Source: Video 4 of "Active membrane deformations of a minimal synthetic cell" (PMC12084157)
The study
The authors build a minimal synthetic cell with no living cells in it. They enclose short stabilised microtubules, kinesin motor tetramers, the crosslinking protein anillin and ATP inside giant unilamellar lipid vesicles (mean radius about 25 µm), and study how the filaments and the flexible membrane affect each other.

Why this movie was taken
It is part of the description of the microtubules inside an active vesicle. The vesicle contains 0.8 mg/ml microtubules, 120 nM kinesin and 1.5 µM anillin. Only fluorescent microtubules are shown (white on black); the membrane is not displayed. There are three panels: left, the confocal z projection over time; middle and right, three-dimensional reconstructions from two other points of view. The caption gives 2.5 s between frames. The printed clock runs from 00:00 to 03:33, apparently min:s; over 70 frames this is nearer 3.1 s per frame, so exact timing is uncertain. Scale bar 50 µm.

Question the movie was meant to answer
How are the microtubules arranged in three dimensions inside the vesicle, and does that arrangement change with time?

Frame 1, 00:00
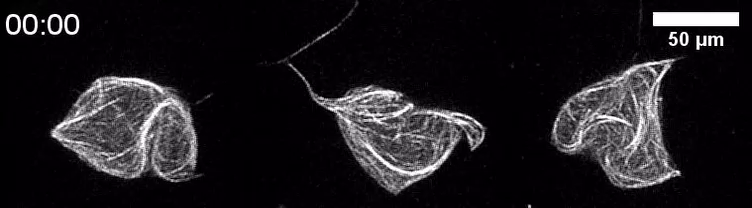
This synthetic cell converts ATP into shape. Its microtubules are short and stabilised, so they should contribute by sliding and bending rather than by growing. Kinesin tetramers can bridge two microtubules and walk along both, sliding antiparallel neighbours apart, while anillin, which crosslinks microtubules whatever their polarity in purified systems (PMC12402178), holds filaments together in bundles. An extending bundle confined by a vesicle must bend or push the membrane outward, and membrane tension and curvature in turn steer the bundle. The movie asks where the filaments lie in three dimensions and whether that arrangement persists.

At the start, the network is already bundled and far from the sphere expected of a relaxed vesicle. In the projection, bundles curve along the outer surfaces and converge on a pointed corner, with a finer mesh between them. A thick, arched bundle borders a deep cleft that separates a smaller lobe, probably a membrane fold, and two short processes of about 10 µm stick out beside this lobe. The reconstructions show differently shaped bodies, so they probably capture other moments. They suggest a shell lining the membrane around a sparser interior, although a shell seen edge-on also brightens in projection. One has a thin process tens of micrometres long, whose microtubules must overlap end to end, probably inside a membrane tube. One frame cannot show whether these forces are still acting.

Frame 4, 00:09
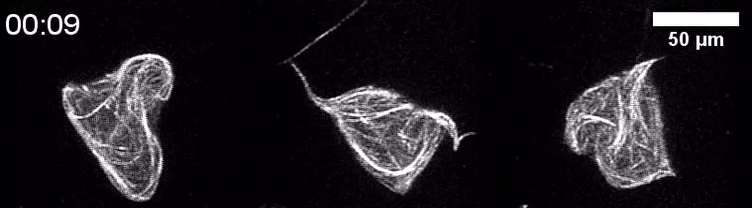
The network is still active: within nine seconds the projected vesicle goes through several shapes. The cleft beside the smaller lobe first narrows to a straight ridge as the opposite corner sharpens. That corner then blunts, and the end above the old cleft curls into a rounded hook, with bundles bending around its rim, while the far end stretches out. The cleft was therefore a passing fold. Probably kinesin slides antiparallel microtubules, lengthening bundles until they push the membrane out or buckle against it, and spare membrane area lets one region extend as another folds. Tumbling could contribute to the apparent reshaping.

Throughout, the projected bundles keep following the changing outline around a dimmer middle. The reconstructed shapes share none of these changes. They alter smoothly, as a fixed object does when the viewpoint turns, so the narrowing of their hooked corner and the thin tip that emerges from it are probably perspective. They show where bundles can lie around the vesicle, but not whether this arrangement lasts.

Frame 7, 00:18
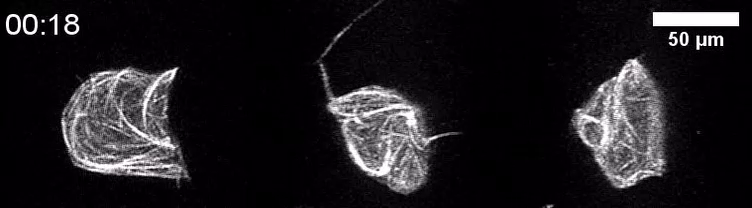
The synthetic cell keeps remodelling: the folded hook opens out while the opposite end shortens and broadens. By 00:18 the projected body is rounded on one side and concave on the other, between two pointed corners. Long bundles sweep around the rounded side and gather at one of these corners. Probably kinesin-driven extension concentrates force where bundle ends meet, while the bundles' stiffness spreads the membrane elsewhere into broad arcs. Tumbling could still supply part of the change. A faint, short process also comes into view on the upper part of the rounded side, where few thick bundles point, so a thin tube may form or last with little microtubule support.

The reconstructions continue to turn around fixed bodies. The thick arched bundle that seems to tighten to a hairpin, the rounded lobe beyond it and the second thin process that seems to lengthen are therefore probably seen from a new angle and are not moving. The same turning shows that thick bundles lie on the outside of the body, curving over it as a shell.

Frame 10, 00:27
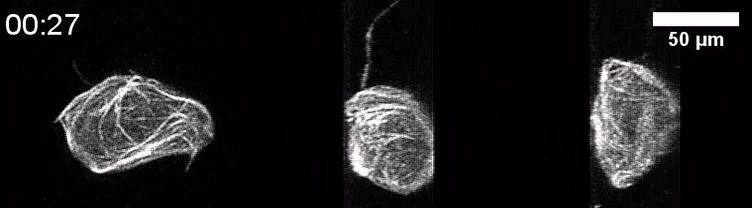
The network swaps which parts of the vesicle it stretches. The concave side fills out by 00:21. Its upper corner is drawn to a spike with a thin process at 00:24, then disappears as that end extends into a blunt beak. By 00:27 the opposite, previously rounded end has a sharp tip, and the beak's underside is indented, with a thin process at its edge. Bundles there fan apart and bend sharply near the beak, while a thick one still spans the body. Probably kinesin sliding lengthens bundles that buckle as the membrane resists; tension from one protrusion may help flatten another, though tumbling could contribute.

The faint process on the upper side stays attached and reaches roughly 13 µm. In the membrane-labelled recording of this same vesicle it carries membrane signal, so it is a tube and not a stray bundle.

The reconstructions are now seen through their depth, which is only about 50 µm and clips the body's edges. Processes that vanish from view may therefore simply have left the imaged stack. From this angle too, many bundles wrap the surface, supporting a shell.

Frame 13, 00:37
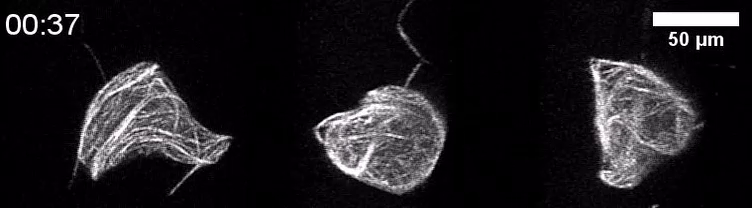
The synthetic cell bends into an arch while its bundles push out at the corners. Bundles that crossed the body in loops at 00:27 give way to long, nearly parallel arcs by 00:37, running from one blunt corner along the deepening concave side and into the beak. This looks like buckling of an aligned sheet: kinesin sliding probably lengthens the bundles, anillin keeps them bending together, and the membrane follows. The arch could partly be the vesicle turning.

Three processes lengthen. The one beside the beak roughly doubles in projected length. Another emerges from the opposite corner by 00:30, lengthens, then swings round as its base nears the neighbouring corner. The faint one on the upper side also roughly doubles by 00:34. It stands on a smooth flank, away from any corner, so it probably relies on few microtubules, whereas bundle ends meeting at corners could drive out the other two. Tilt also alters projected length.

The reconstructions widen again with the kinked process intact, as expected from a turning viewpoint. Arcs ringing a dimmer centre again suggest a surface shell.

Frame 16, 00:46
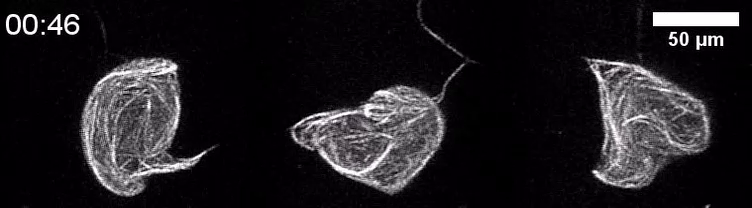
The synthetic cell's arch closes up, probably because its bundles keep lengthening after they have buckled. The nested arcs steepen by 00:40 and square off into a tight bend by 00:43. By 00:46 they give way to an oval with bundles curving along both sides of a dimmer, fine-meshed middle. The concave side fills while the beak thins to a flat, tapering spike edged by a dense bundle, so the membrane probably folds around the bend, though turning could also bring a hidden face into view.

Two of the thin processes are not permanent. The one beside the beak curves toward the body and is no longer distinct by 00:43; the one at the lower corner shrinks to a stub and vanishes by 00:43. The membrane label of the same vesicle shows no tube left at either place, so they probably retracted or merged with the body, or left the imaged volume; losing microtubules alone would have left a tube. The faint upper process persists and turns more upright, so thin tubes can outlast the bundles' rearrangement.

In the reconstructions, the same bundles and kinked tether change only their projected spacing, consistent with a turning viewpoint.

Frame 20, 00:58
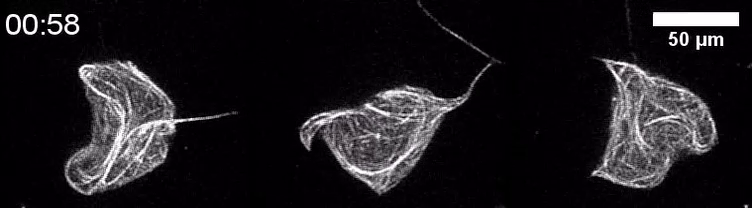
The synthetic cell reverses the curvature of one side within about nine seconds, as its bundles probably buckle inward. The side that was rounded at 00:49 flattens and gains a waist by 00:52, then folds into a deep concavity by 00:58. The thick bundles there kink together, as expected if anillin couples them while kinesin sliding lengthens them. Dimmer mesh extends beyond the bright kink, so these bundles probably mark a ridge on one face, with another sheet behind. Turning could exaggerate the fold.

Meanwhile the beak's flat spike narrows into a thin, straight process of similar projected reach, and its root shifts from the lower corner to mid-body, opposite the fold. Bundles converge at this root from the surface, suggesting that they support the process and that membrane tension gathers the spike into a tube. The faint upper process stays attached but dims.

The reconstructions show their fixed bodies from the reverse side, so the tapered neck under the kinked process and the hooked tip opposite it are structures seen from a new angle. They say nothing about this fold, but bundles again cover the surface of this face.

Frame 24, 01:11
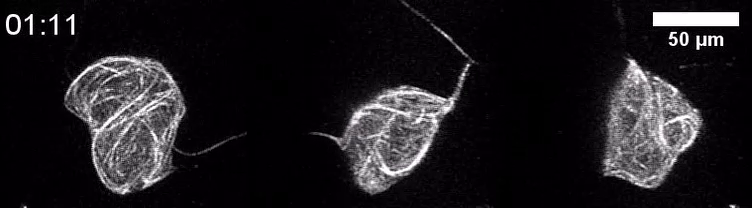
The synthetic cell undoes its fold, so the inward buckle was reversible. Between 00:58 and 01:05 the kinked thick bundles straighten while finer mesh, including a hooked bundle, fills the concavity. The upper corner flattens into a horn, then fans out into a dome by 01:08. By 01:11 nearly parallel bundles cross a shallow waist between two rounded lobes. Probably kinesin sliding redistributes bundle length until the kink releases its bending energy and the membrane re-expands, though turning could also bring this face into view.

The thin process bends near its root by 01:05 and stays curved as that root shifts down the body. Its far end moves less, as expected if fluid drag holds a flexible tube while the body pulls its base. It also dims, perhaps from losing microtubules or changing depth.

In the reconstructions, a thin process reappears at the hooked corner as the viewpoint comes round, so perspective had hidden it. In the projection, bundles curve around both lobes' edges while their alignment changes, which fits a surface layer but cannot prove one.

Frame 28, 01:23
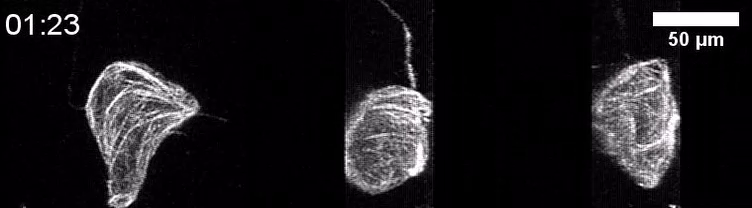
The synthetic cell reorganises from two lobes into a bent, tapering body, as its bundles line up between two points. The bundles crossing the waist at 01:11 first tilt and bow. By 01:20 the waist is gone, and by 01:23 nested arcs sweep from a sharp side corner into a narrow lower neck with a bright tip, around a newly concave flank. Kinesin sliding along aligned bundles probably stretches the membrane at both ends, while anillin keeps neighbours bending together. On a closed, sphere-like surface, aligned filaments must leave defects, and on other flexible microtubule-kinesin vesicles these grow protrusions (PMC5121334); the corner and neck may be such sites. Turning could exaggerate the taper.

The curved thin process straightens and a second appears below it by 01:17. Both look shorter and fainter by 01:23. The membrane label shortens with them, so the tubes themselves probably retract or tilt. On the opposite, rounded flank, the faint process is visible again as a slack curve that leaves the body sideways and bends upward, suggesting little tension.

The reconstructions narrow again as they turn edge-on, with bundles wrapping the surface.

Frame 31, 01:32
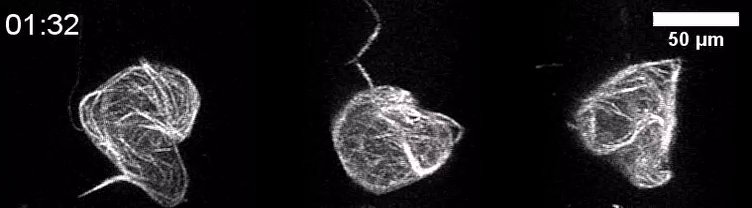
The synthetic cell turns one protrusion into a rounded lobe while pushing out another, so its aligned bundles buckle again. The side corner, where the nested arcs converged, first stretches slightly, then curls into a hook by 01:29. By 01:32 it has swollen into a lobe that meets the body at a bundle-lined crease. Kinesin sliding probably keeps lengthening the bundles until they bend past the tip instead of pushing it out, and spare membrane follows the loop; turning could add to this.

At the lower neck, bundles splay sideways by 01:26 and gather into a tapering spike. As it lengthens, a finer-meshed rounded end drops below its root. Dense bundles run into the spike, suggesting that the focus of pushing has moved there. The thin process at the old corner is gone by 01:26.

The faint process on the far flank stays attached while its root slides down the side, leaving it folded back along the body. A root that moves without detaching fits a tube on fluid membrane. The turning reconstructions again show fixed bodies with bundles over their surfaces, so they locate the bundles but do not follow them.

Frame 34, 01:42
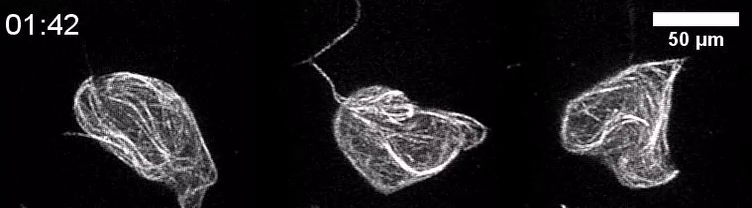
The synthetic cell trades its folded lobe for an elongated body, as its bundles realign along one long axis. The crease opens by 01:36 while the lower end is drawn into a finer-meshed tail. By 01:39 a notch separates two blunt, finger-like lobes, their rims lined by curving bundles. It is gone by 01:42, leaving a smooth body with lengthwise bundles. Kinesin sliding probably extends these aligned bundles and stretches the membrane with them. The notch disappears within about three seconds, so one lobe may have swung over or in front of the other instead of flattening out.

Several interior bundles keep converging where the body narrows into the tail, probably a defect or fold that survives the shape change. The spike's root slides up the flank, and the spike thins as bundles near its root lie along the surface, so pushing there has probably weakened. The tail reaches the image edge, hiding its full length.

The reconstructions again show the same bundles and kink from a turning angle.

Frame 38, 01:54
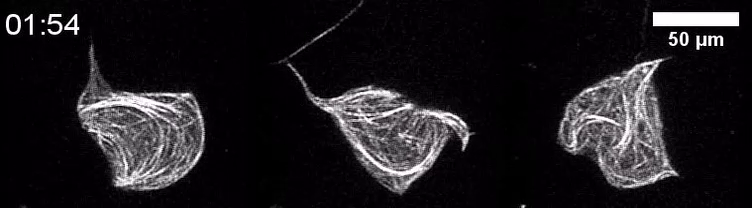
The synthetic cell's lengthwise bundles buckle together into C-shaped arcs while one corner is drawn into a new process. The lower tail and flank spike are gone by 01:45, and the blunted end rounds out as the bundles bow. By 01:54 nested arcs connect two corners across a concave flank. Kinesin sliding probably lengthens the bundles, with anillin keeping neighbours bending in step, though turning could add to the curvature. The arcs' lower focus seems to continue the interior convergence seen at 01:42, which fits a persistent defect or fold.

The upper corner sharpens with bundles running into it until 01:48. It rises close to where the faint process was still rooted at 01:42. That process is no longer visible at 01:45, so the corner may have absorbed or reused it. The thick bundles then swing across beneath the corner, leaving a faint, sparsely filled cone that lengthens by 01:54. Its tip advances while the shoulder draws away. In the membrane-labelled recording of this same vesicle the cone is a membrane tent holding few microtubules, which tension could narrow.

The reconstructions still show the same kinked process and bundle-lined surfaces from a changing angle.

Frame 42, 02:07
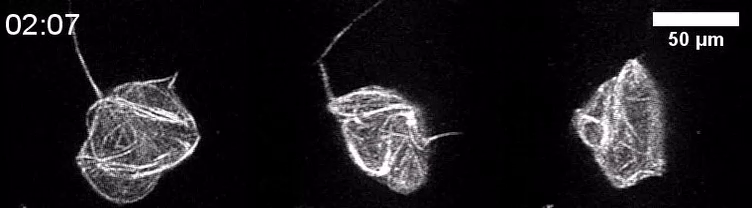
The synthetic cell's C-shaped arcs close into loops as its concave flank fills, so its bundles now curl around a point instead of running between two corners. The flank bulges by 01:57 with tightly curved bundles inside it, and a small whorl persists there through 02:07. Kinesin sliding probably keeps bending the bundles until they wrap around a defect in their alignment, though turning could bring a hidden whorl into view.

Thick bundles gather into two bands that come to share a corner by 02:07. Finer-meshed membrane domes beyond the upper band by 02:00 and beyond the lower one by 02:07. Stiff bands may cinch the vesicle while enclosed fluid bulges the sparsely supported regions.

The faint cone narrows into a long, thin process by 02:00, supporting the earlier idea of a membrane tent drawn into a tube. A short second spike appears by 01:57 and ends up on the upper dome.

The reconstructions reveal loops and a fine-meshed lobe from a turning angle, again fitting a surface shell.

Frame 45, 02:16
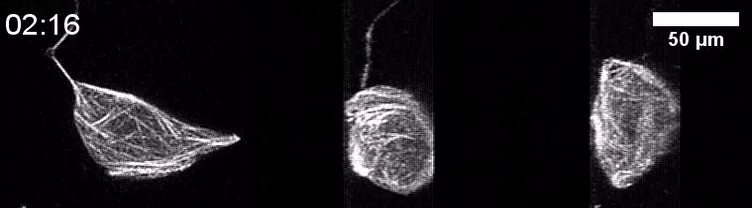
The synthetic cell stretches into a two-pointed teardrop as its looped bundles straighten and focus into one tip. The two bands spread by 02:10 while their shared corner advances into a bundle-filled cone. Body length grows by about 20 µm in nine seconds, faster than kinesin typically walks, so many sliding overlaps probably add in series, or buckled bundles release stored bending energy; tilt could contribute.

The domes appear to supply membrane for this. The upper one flattens under straightening bundles by 02:10, and the lower one shrinks to a hooked point, then to a bundle-thick edge by 02:16. The whorl breaks up by 02:10 into straighter, crossing bundles, perhaps on opposite faces, so that defect was transient.

The long process kinks as its root moves outward, as expected if fluid drag holds the far part while the body pushes its base. The spike on the upper dome disappears by 02:13.

The reconstructions turn again, with arcs wrapping the surface.

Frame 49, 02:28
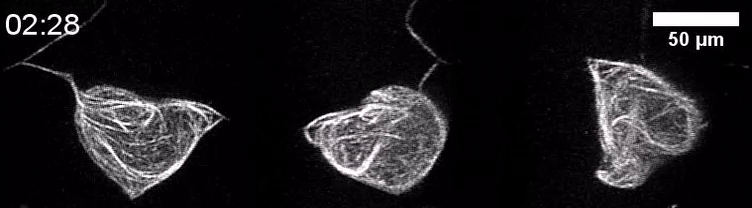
The synthetic cell's single tip gives way to a three-cornered body, probably because the bundles that filled the cone buckle once they have stretched it out. The tip bends by 02:19 and curls into a bundle-rimmed hook by 02:25. By 02:28 the hook has opened into a shorter, pointed corner, so projected body length falls while width grows.

The spare membrane seems to go elsewhere. A striated dome rises beside the long process's root by 02:22, with thick bundles crossing its base. The opposite side bows out and sharpens into a corner by 02:28, a finer mesh extending beyond a thick arc. Kinesin sliding probably redirects pushing as bundles reorient, though turning could contribute.

The process's kink drifts outward and a short side branch lengthens from it. Microtubules lie in each arm, and the membrane label of the same vesicle follows each arm too, so this is probably a three-way membrane-tube junction.

The projection at 02:25 is the very body shown in the middle reconstruction: kinked tether, striated dome, arched bundle and hook all coincide. That panel is therefore this moment turned through all angles. It shows the thick bundles lying on the outer surface, with a dimmer, fine-meshed interior.

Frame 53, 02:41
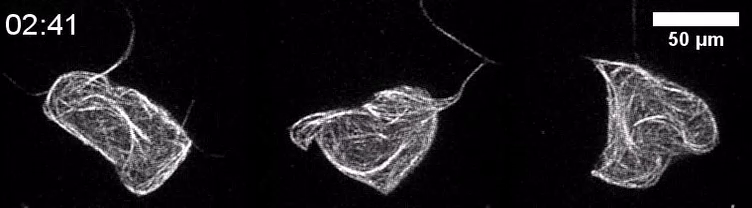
The synthetic cell changes from three corners to an oblong body as its bundles realign along a new long axis. The lower corner rounds off by 02:34 while both flanks pinch into a waist; by 02:41 the flanks fill and lengthwise bundles fork in mid-body. Kinesin sliding probably stretches the vesicle along the aligned bundles, though turning could contribute.

Bundles converging on the side corner draw out a thin process by 02:34, with a short spike beside its base. A dense edge bundle then kinks into a ridge that reaches this corner by 02:41, as the process fades, perhaps because the advancing body absorbs its base.

The long process's branch point jumps roughly 35 µm inward between 02:28 and 02:31, leaving a shared stem of about 12 µm while the side arm lengthens. By 02:37 the branch point has reached the body, and by 02:41 the two arms leave it separately. Membrane label follows both arms in the same vesicle, and a three-dimensional view at the 02:31 stage keeps them joined from every angle, so crossing tubes are unlikely. Tension can slide a three-way junction through fluid membrane to shorten total tube length.

The reconstructions keep turning, with bundles wrapping the surface.

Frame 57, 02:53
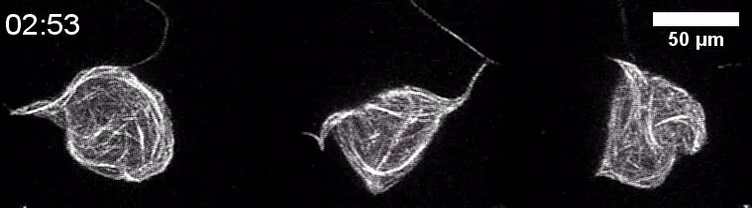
The synthetic cell gathers into one round body with a single thick protrusion, as its bundles wrap around the rim and focus into a neck. The oblong body pinches slightly by 02:44, then its upper end sharpens into a corner by 02:47. By 02:53 this corner has become a bundle-filled spike roughly 30 µm long, while the opposite corners shrink into a smooth curve. The spike rises where the faint former side arm joins the body: the arm is still seen beyond the corner at 02:47 and beyond the tip at 02:50. An existing membrane tube may therefore offer the bundles an opening to push into. A round body encloses its volume with little membrane, so spare area probably moves into the spike; turning could exaggerate the rounding.

Bundles on the lower flank curl into a whorl by 02:47, tighten into loops by 02:50, then give way to short, crossing bundles by 02:53, so this probable defect is also brief.

The long process stays attached as its visible junction shifts along the rim, but the short processes at the shrinking corner fade.

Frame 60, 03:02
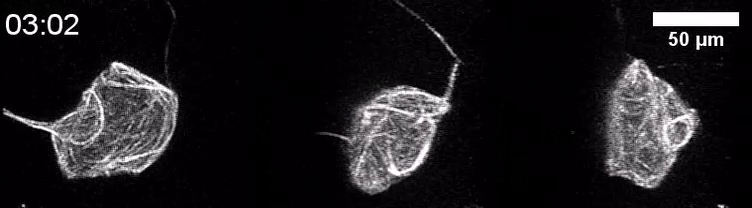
The synthetic cell thins its thick protrusion while the bundles at its base bend into a loop. The spike reaches the image edge by 02:56 as a broad band with bundles along both margins. Its upper margin then bows into the body, and by 03:02 it forms a U roughly 25 µm across around finer mesh, while the spike has narrowed to a thin process. Kinesin sliding probably kept lengthening these bundles until they buckled at the neck, folding a membrane lobe over the body, though turning could bring that lobe into view.

The round outline becomes angular by 02:59, and the short, crossing interior bundles give way to nearly parallel arcs, so local alignment returns within seconds.

The long process bends almost at a right angle near its base at 02:56, then runs straight to the side corner by 02:59. Its root probably slid through fluid membrane, letting tension shorten the tube.

In the turning reconstructions, a curved thick bundle comes to look like a closed ring, probably through perspective.

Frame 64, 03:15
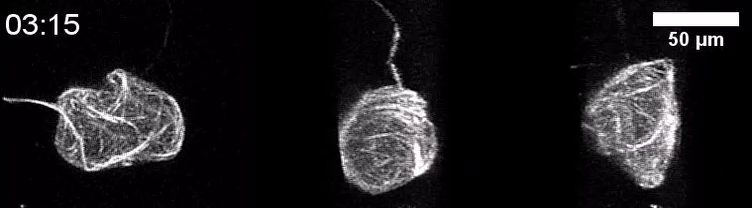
The synthetic cell opens its loop into a sharply bent bundle while a new corner rises and buckles. The U at the protrusion's base spreads across the body by 03:05, then opens by 03:08 into an oblique mid-body bundle and a V whose point reaches the lower edge by 03:12. Probably kinesin sliding feeds length into the loop until bending concentrates at this kink. One V arm runs straight into the thin process, supporting the view that surface bundles anchor it; a finer-meshed dome swells beyond that arm. The U may have been a passing ridge rather than a separate folded lobe, though turning could also unfold it.

The upper peak flattens along parallel bundles by 03:08. A bundle-filled spike then rises from this edge by 03:12 and curls into a hook by 03:15, so pushing turns into buckling within about three seconds.

In the turning reconstructions, the apparent ring narrows to an edge, confirming a perspective effect, while nested arcs wrap a dimmer centre, again fitting a shell.

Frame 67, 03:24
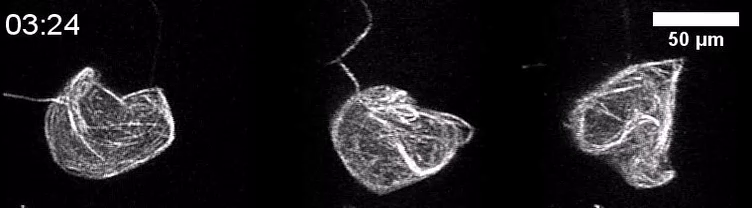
The synthetic cell swaps its hook and lower kink for a sharp fold on the opposite side, so bending is again relocated rather than stored in one place. By 03:18 the hook has spread into a rounded lobe rimmed by an arched bundle. By 03:21 this lobe has flattened into a concave edge, which by 03:24 is a V-shaped notch between two corners. Its straight, bundle-lined sides suggest stiff bundles hinged at a crease, probably buckled inward as kinesin sliding lengthens them, though turning could deepen the notch.

The lower V opens as its rim arm smooths into a continuous arc by 03:21. The other arm detaches from the rim and bends toward the upper peak, while the thin process beside it fades, perhaps losing bundle support. The faint long process now meets the new corner. Nearly parallel mid-body bundles persist throughout, so local alignment outlasts the edge's reshaping.

In the turning reconstructions, a short spur emerges at the tether's kink, suggesting a branch there. Bundles still trace the surface.

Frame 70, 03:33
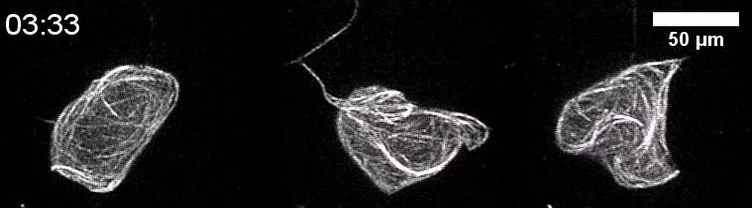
The synthetic cell undoes its notch within about six seconds and becomes an oblong body, as its bundles gather into a band around the rim. By 03:27 one corner has rounded into a lobe rimmed by arched bundles; by 03:30 only a shallow step remains, and by 03:33 it is smooth. Kinesin sliding and release of bending energy probably let the creased bundles straighten and the membrane re-expand, though turning could swing the notch out of view. A bundle inside the lobe sharpens into a kink by 03:30, while a thick bundle flattens the lower end, so bending has moved again.

The thin side process dims and shortens as its root slides down the rim, away from a dense bundle node that curls into a small ring and then disappears. Losing this anchor may weaken its support.

The turning reconstructions still fit a surface shell. Over the movie, bundles keep lining the surface while their directions and the shape keep changing, and reshaping shows no clear slowing by the end.

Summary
This synthetic cell turns ATP into shape change. Kinesin tetramers probably slide antiparallel microtubules, anillin bundles them, and the lengthening bundles push out or buckle against a soft membrane, whose tension pushes back. At 00:00 the bundled network was already far from spherical. It then reshaped repeatedly: it arched and closed up (00:37–00:46), folded inward and reopened (00:58–01:11), elongated along aligned bundles (01:42), curled into loops (02:07) and stretched into a bundle-filled tip (02:16) that soon hooked. It became oblong (02:41), rounded with one thick protrusion (02:53), creased into a notch (03:24) and smoothed again (03:33). Thin membrane tubes grew, shifted their roots and faded; a faint one stayed on the upper side from 00:18 to 01:42. Pushing and buckling moved between sites with no clear slowing. Motors and forces are inferred, and turning may account for some changes. The membrane-labelled movie of these same frames runs at 2.5 s per frame, so real changes are probably faster than the printed clock suggests.

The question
The microtubules form curved bundles that mostly line the surface around a sparser interior, converging at corners and entering tubes. The reconstructions do not advance with the clock. Each is one fixed volume turned through a full circle every 35 frames, so it repeats at 01:48 and looks mirrored near 00:52. The middle one is the vesicle at 02:25. The right one matches a moment nine frames after this movie ends, as seen in the membrane-labelled movie. These are two three-dimensional snapshots of one vesicle: both show bundles over the surface, but with different directions and shapes. The projection shows bundle directions changing within seconds between and around them. In equatorial sections of another recording from this study, microtubule signal just inside the membrane is about four to five times that in the middle. A surface layer that lasts while its bundles reorient is therefore well supported, although no volume is followed continuously here.

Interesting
1. The long process's branch point slid about 35 µm along its shared stem between 02:28 and 02:31 and reached the body by 02:37. Membrane label and a three-dimensional view at 02:31 support a true three-way tube junction, which tension may move to shorten total tube length. High confidence in the junction, moderate in the cause. Altering tension osmotically during fast volumetric imaging would test it.

2. Pushing became buckling within seconds: bundle-filled tips curled into hooks (02:16–02:25, 03:12–03:15). A membrane-labelled close-up from the same study shows a bundle-filled corner advance and then bend sideways, so hooking is probably real. Moderate confidence in a load or length threshold. Varying anillin, kinesin and tension while measuring tip length would test it.

3. Whorls appeared and broke up (01:57–02:10, 02:47–02:53). They may be alignment defects that steer protrusions, as reported on flexible microtubule-kinesin vesicles (PMC5121334). Low confidence, because overlapping faces can look like whorls, and at 02:47–02:53 a spike instead rose where an older tube was rooted. Mapping bundle direction over time on the reconstructed surface would show whether defects or old tubes precede protrusions.

